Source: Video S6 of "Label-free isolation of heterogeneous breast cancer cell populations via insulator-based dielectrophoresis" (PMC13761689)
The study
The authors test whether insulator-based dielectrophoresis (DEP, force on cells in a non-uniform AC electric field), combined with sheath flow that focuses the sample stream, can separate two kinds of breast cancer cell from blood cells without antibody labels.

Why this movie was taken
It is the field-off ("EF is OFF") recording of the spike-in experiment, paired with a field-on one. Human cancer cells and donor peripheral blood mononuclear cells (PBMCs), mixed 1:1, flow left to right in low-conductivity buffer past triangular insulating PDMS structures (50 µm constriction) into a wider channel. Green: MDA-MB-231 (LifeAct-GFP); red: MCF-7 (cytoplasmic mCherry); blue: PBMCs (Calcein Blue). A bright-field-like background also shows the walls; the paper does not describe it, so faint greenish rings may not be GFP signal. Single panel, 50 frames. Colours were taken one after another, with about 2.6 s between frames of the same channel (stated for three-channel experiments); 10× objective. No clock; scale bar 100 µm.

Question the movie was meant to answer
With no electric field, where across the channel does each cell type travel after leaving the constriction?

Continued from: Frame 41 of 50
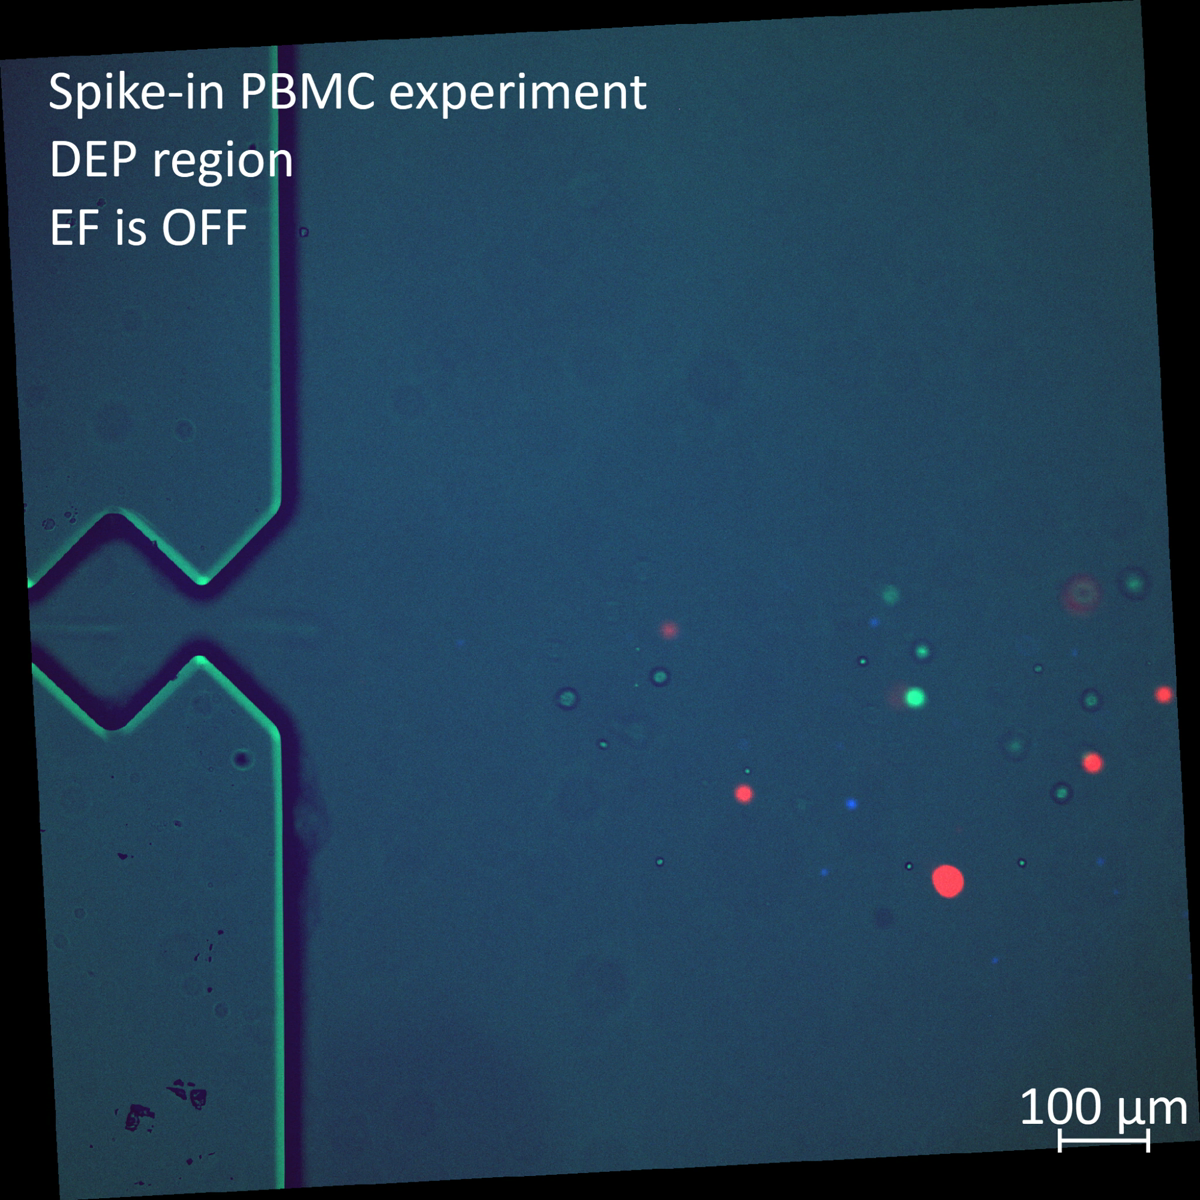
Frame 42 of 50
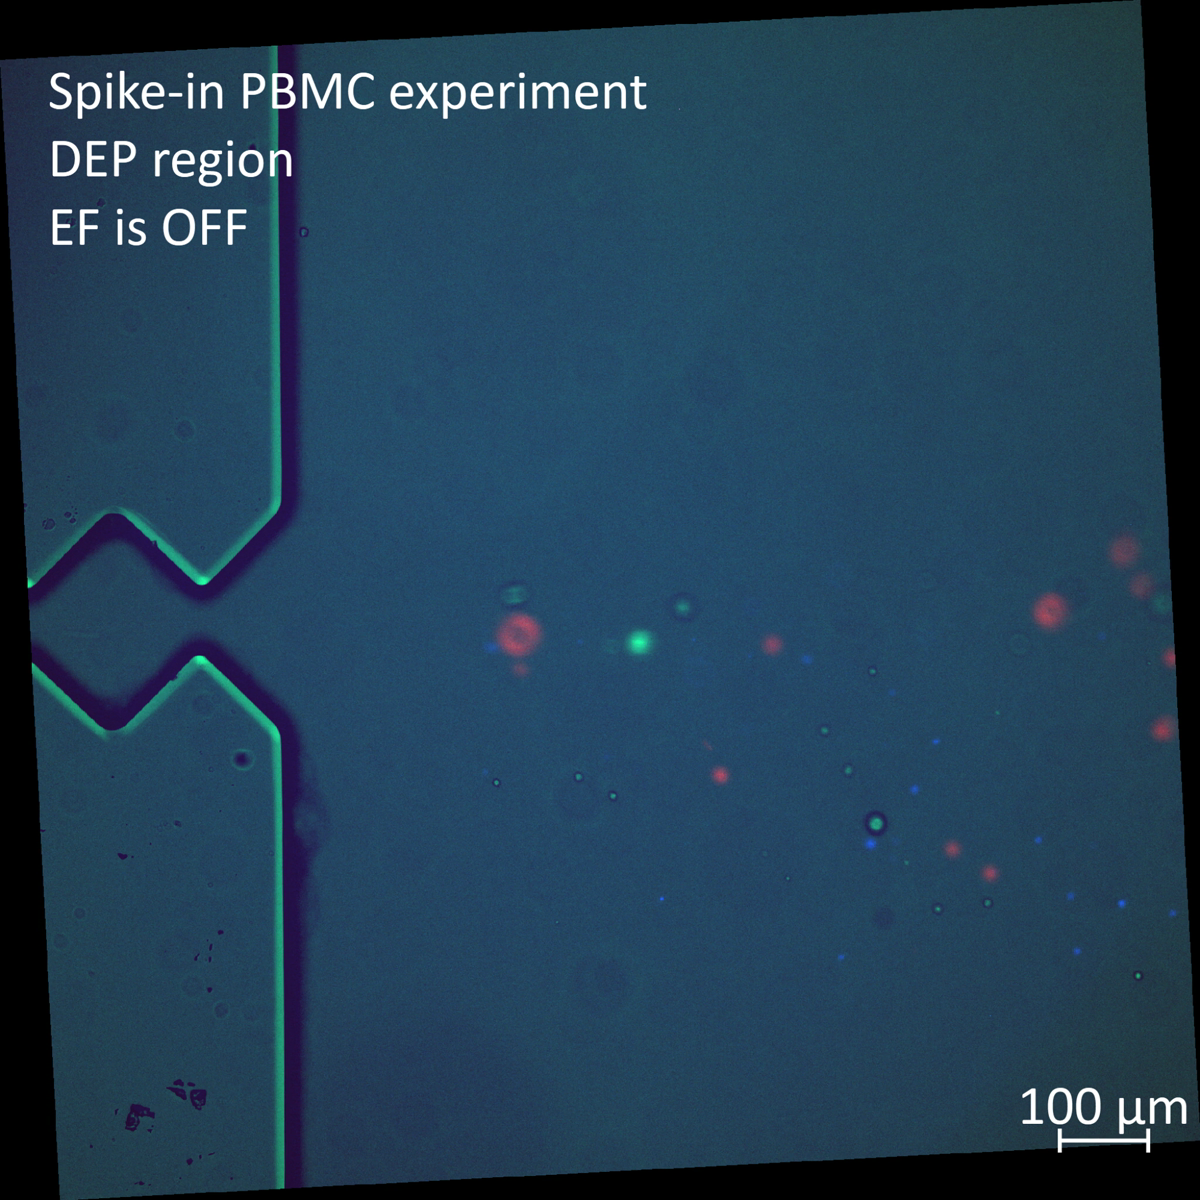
With the field off, flow again replaces the whole set, and this one is unusually rich in Calcein Blue. About a dozen compact spots, probably PBMCs, lie mostly 135–380 µm off-axis on the usual side. mCherry MCF-7 cells run from about 80 µm across the axis to 285 µm off it, with most inside 125 µm, and the one bright LifeAct-GFP MDA-MB-231 cell is about 25 µm off.

The outward lean of Calcein Blue revives a size effect I had weakened, but only as a tendency, since three MCF-7 cells share the outer paths. Dim rings roughly 10 µm wide, in both sets, also reach farther out than most larger rings; some may be PBMCs recorded at another moment.

Depth may matter too: the MCF-7 signals on or across the axis include the broadest, blurriest ones, while the outer three are compact. Cells at different heights probably meet differently displaced flow.

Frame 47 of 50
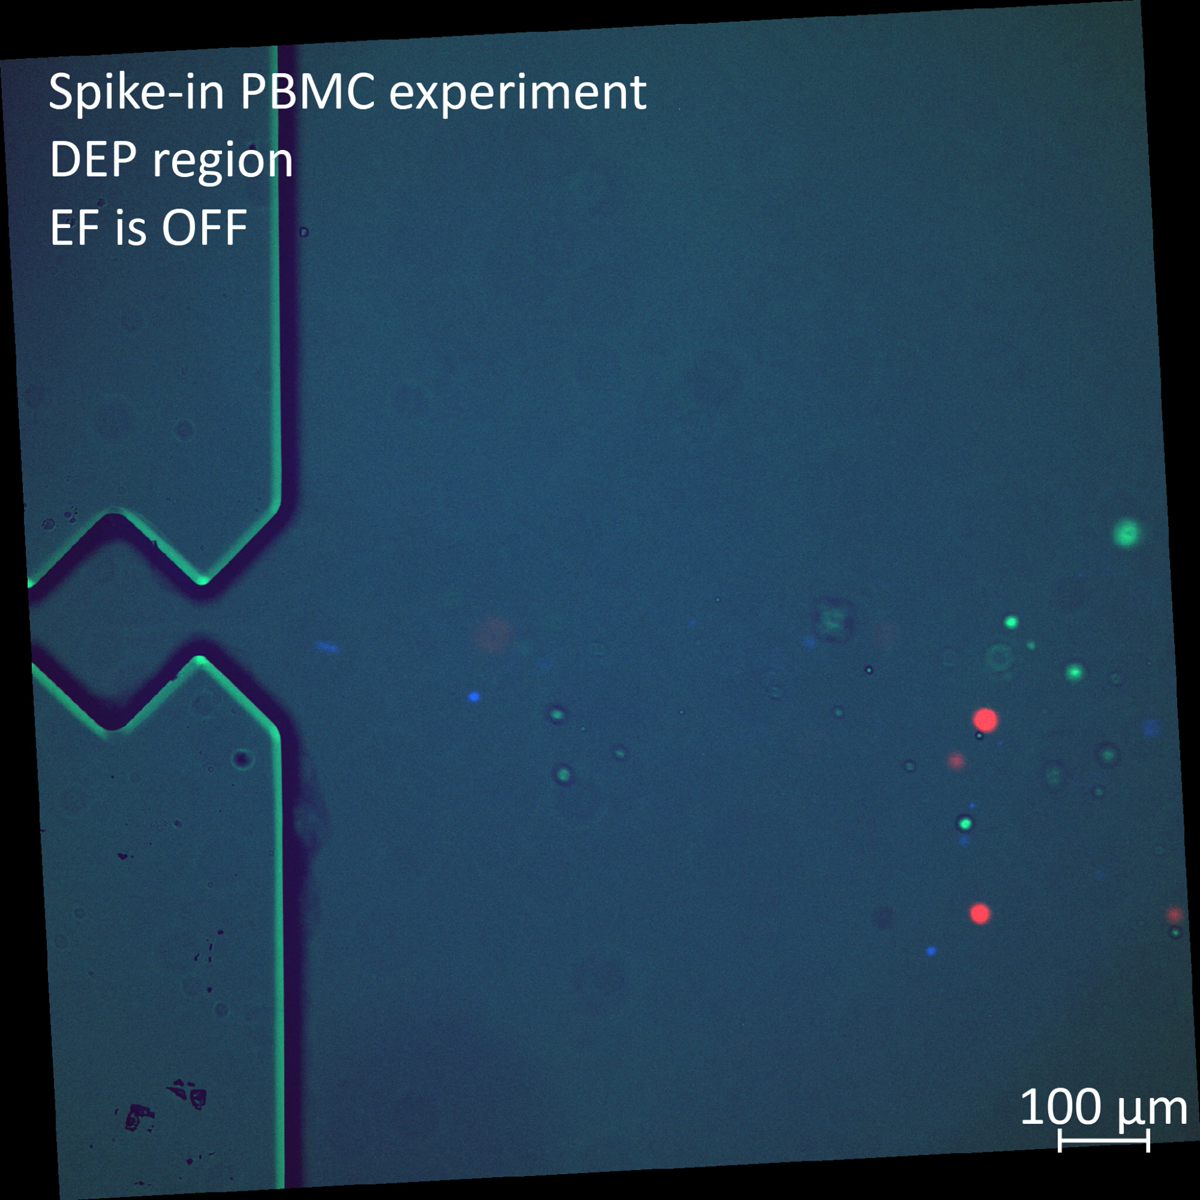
With the field off, flow replaced the cells through five more turnovers without sorting the cancer lines. The outward lean of Calcein Blue in my last note did not persist as a separate PBMC path: its spots now run from near the axis to about 365 µm off it on the usual side, with two mCherry MCF-7 cells nearly as far out at about 325 µm. LifeAct-GFP MDA-MB-231 cells run from 100 µm across the axis to 225 µm off it, and an MCF-7 also crossed by about 70 µm one frame earlier.

A Calcein Blue streak about 25 µm long, probably a PBMC, lies just beyond the gap and tilts slightly toward the usual side, while a spot about 165 µm farther downstream is round. This adds support, in this channel, for slowing and outward turning after the gap.

Depth remains a partial explanation: the far-side MDA-MB-231 and near-axis MCF-7 signals are blurred and the outer MCF-7 cells mostly compact, yet one sharp MDA-MB-231 cell travels on the axis.

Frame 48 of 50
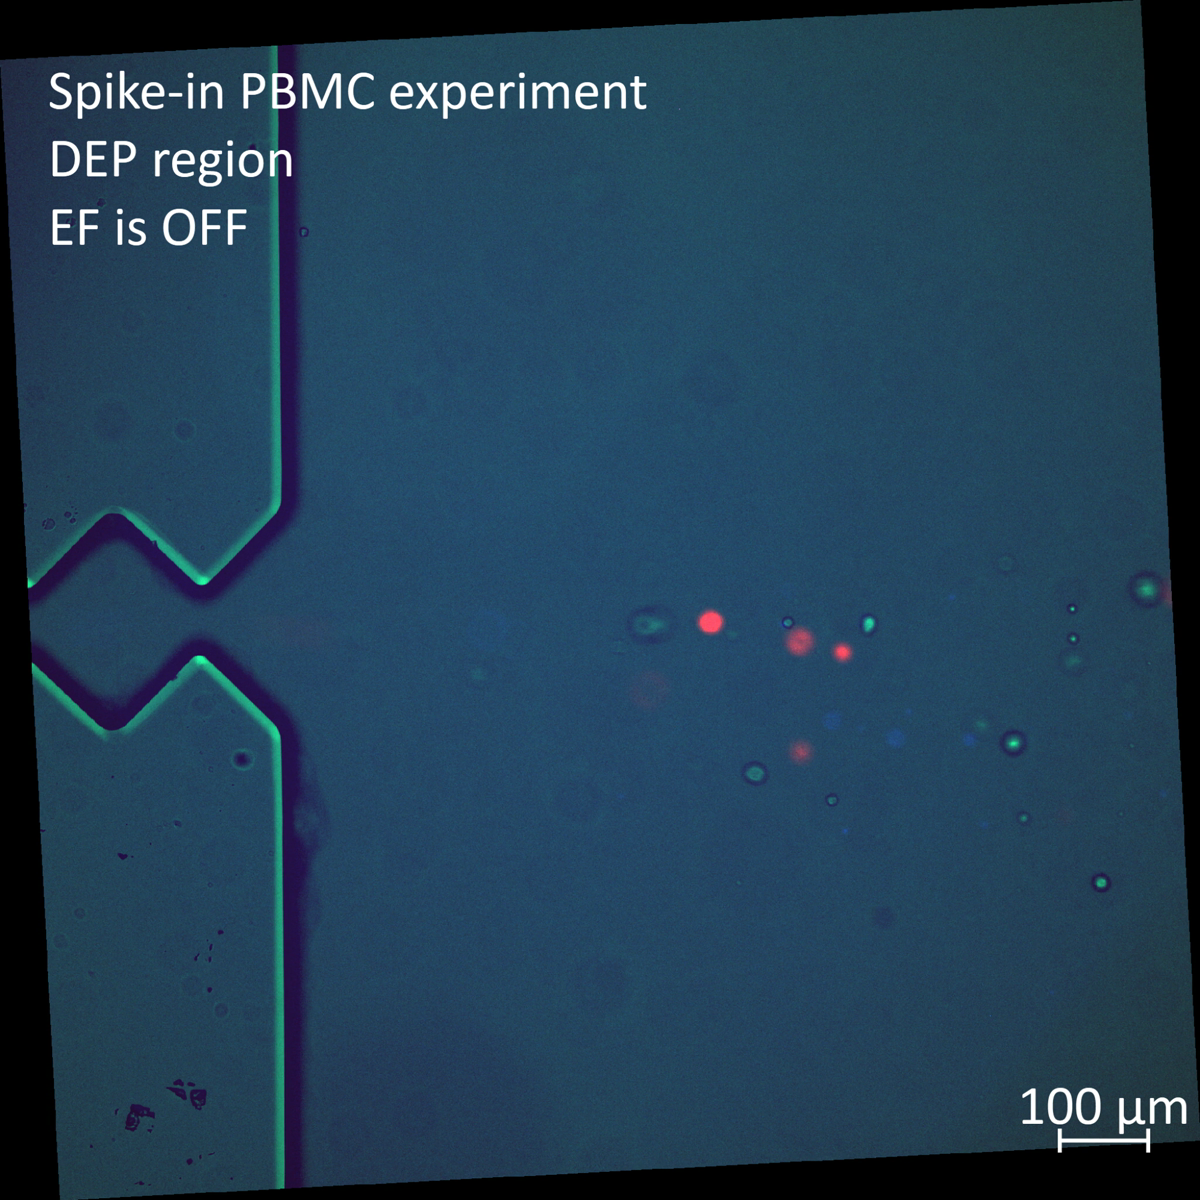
With the field off, flow replaces the whole set again and now carries MCF-7 along a tighter path: the three brightest mCherry cells travel from the axis to about 35 µm off it. A dimmer one about 145 µm off on the usual side, and another cut off at the view's edge about 30 µm across, show that this is a tendency within a still-shared fan.

Blurred Calcein Blue discs, probably defocused PBMCs, lie about 110–135 µm off-axis, short of the outer paths seen before, so PBMCs still have no fixed path.

No cell is clearly MDA-MB-231. Several bodies, from about 35 µm across the axis to 295 µm off it, have moderately bright GFP-channel centres inside dark rims. Because centre and rim align in moving cells, both were probably recorded together, and an unlabelled cell could focus light this way. My last note's 225 µm limit for MDA-MB-231 relied on a brighter rimmed cell and is therefore less secure.

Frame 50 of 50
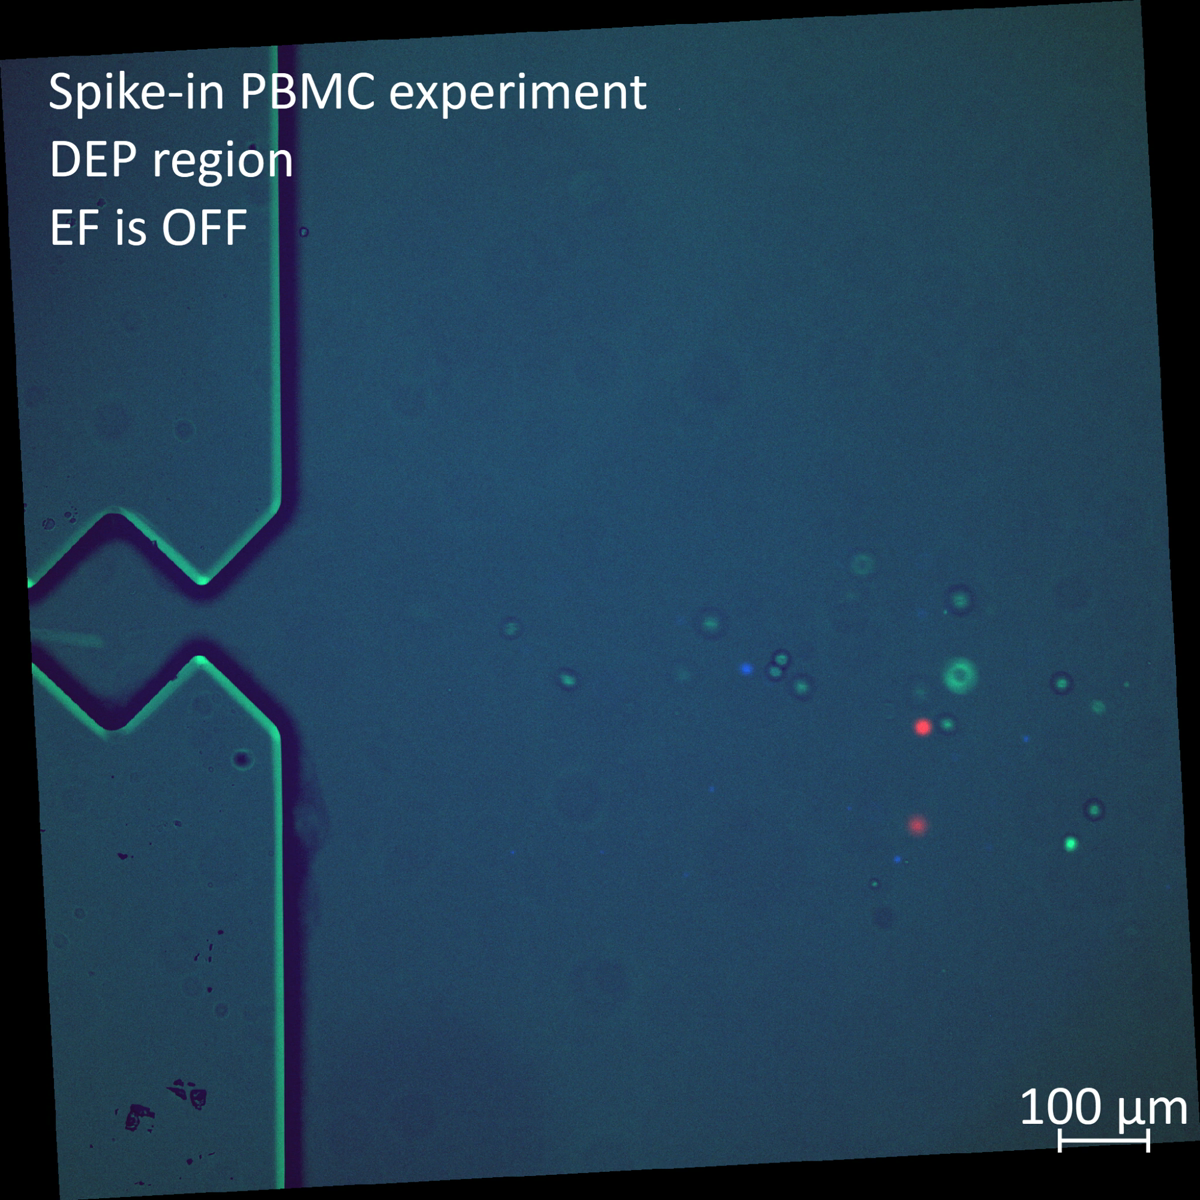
With the field off, flow replaces the set twice more and keeps mixing the cell types. The tight MCF-7 path in my last note did not last: one frame later mCherry cells ran from about 95 µm across the axis to 85 µm off it on the usual side, and now two lie about 120 and 235 µm off. One compact, bright LifeAct-GFP MDA-MB-231 cell lies about 255 µm off-axis, while a large, rimless GFP ring, probably a defocused MDA-MB-231 cell, is about 65 µm off. Calcein Blue spots, probably PBMCs, span about 55–270 µm among them.

A GFP-channel streak at least 80 µm long, cut off by the view's edge, drifts toward the usual side as the pocket widens. That cell was already off-centre before the final gap, so entry position may add to sheath asymmetry.

Overall, flow alone gives a broad, one-sided, shared fan, not separate streams. Within it the types lean apart: median off-axis distance is about 105 µm for brighter MCF-7, 160 µm for bright MDA-MB-231 and 170–195 µm for Calcein Blue spots. Bright MDA-MB-231 also became scarcer, from about four to fewer than two per frame, while MCF-7 held steady; probably they settled or stuck upstream.

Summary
Rounded, detached cancer cells and PBMCs are passive passengers here. With no field to exert a DEP force, fluid drag sets their paths. At about 2.6 s per frame, the movie covers roughly 127 s, and nearly every frame shows a fresh set of cells. Cells streak near the gap and are rounder downstream, as expected if flow slows where the channel widens (frame 1, 0 s; frame 38, ~96 s). They fan out mainly to one side of the axis, probably through unequal sheath flow, perhaps aided by off-centre entry (frame 50, ~127 s); the companion field-off recording without PBMCs leans the same way. Delivery was irregular: sparse at ~21 s (frame 9), MCF-7-rich at ~70 s (frame 28). Bright MDA-MB-231 signals fell from about 4 per frame in the first third to 1.7 in the last, while MCF-7 and Calcein Blue signals did not fall. Each cell is newly arrived, so bleaching is an unlikely cause; settling or sticking upstream is a guess. Travel depth probably influences position too, since far-side MCF-7 are dimmer and broader than outer ones.

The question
The movie answers this largely for the cancer cells and partly for PBMCs. Without a field, MDA-MB-231 and MCF-7 share one broad fan, out to about 400 µm off-axis on the usual side. Across the axis, MDA-MB-231 reach about 100 µm, and MCF-7 about 150 µm, once roughly 180 µm at the view's edge (frame 17). Frame 36 puts both lines at 350 µm; frame 38, with MCF-7 near the axis and one MDA-MB-231 about 360 µm out, shows how one set can mislead. Pooled over the movie, the types lean apart within this fan: median off-axis distance is about 105 µm for brighter MCF-7, 160 µm for bright MDA-MB-231 and 170–195 µm for Calcein Blue spots, probably PBMCs. MCF-7 also lie nearer the axis in the PBMC-free recording (about 125 against 195 µm). The gap between the two lines is less secure, because in-focus cells alone do not separate clearly. In the paired field-on recording, both cancer lines move to medians near 400–450 µm while Calcein Blue spots stay near 150 µm, so flow alone does not produce the separation. Faint specks and rings of unknown type prevent a firm PBMC distribution, and two Calcein Blue signals travelled about 190–215 µm across the axis (frames 1 and 11).

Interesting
First, the order from axis outward follows apparent size: in-focus signals are about 19 µm wide for MCF-7, 14 µm for MDA-MB-231 and 9 µm for Calcein Blue. In other devices, asymmetric sheath flow pins cells to one wall of a narrow segment and sorts them by size after it widens (PMC5002493). A weak version may act here; I am moderately sure of the lean, less of its cause, since depth and focus differ too. Test: beads of 9, 14 and 19 µm with the field off.

Second, MCF-7 cells often pass as doublets or clumps (frames 9, 18, 37), and dim ringed cells do too (frame 36). Rims appear with the GFP exposure and never around mCherry signals, and similar clumps pass without PBMCs present, so many ringed clumps are probably MCF-7. MCF-7 carry wild-type E-cadherin, whereas its promoter is hypermethylated in MDA-MB-231 (PMC6875428). Adhesion could survive the constriction and alter DEP sorting. Test: simultaneous-colour, high-speed imaging with and without EDTA or E-cadherin-blocking antibody.

Third, whether PBMCs are scarce depends on what is counted: about 190 moderately bright Calcein Blue signals pass against about 325 bright cancer-cell signals, but about 400 if faint specks are included. Specks may be small lymphocytes, dim PBMCs or fragments. Test: CD45 and a viability dye, counted at inlet and outlet.

Fourth, tiny GFP specks (frames 25, 38), and occasional mCherry ones, may be blebs or fragments from stressed or dying cancer cells. Confidence is low. Test: annexin V and a DNA dye, sampled before and after the constrictions at several flow rates.

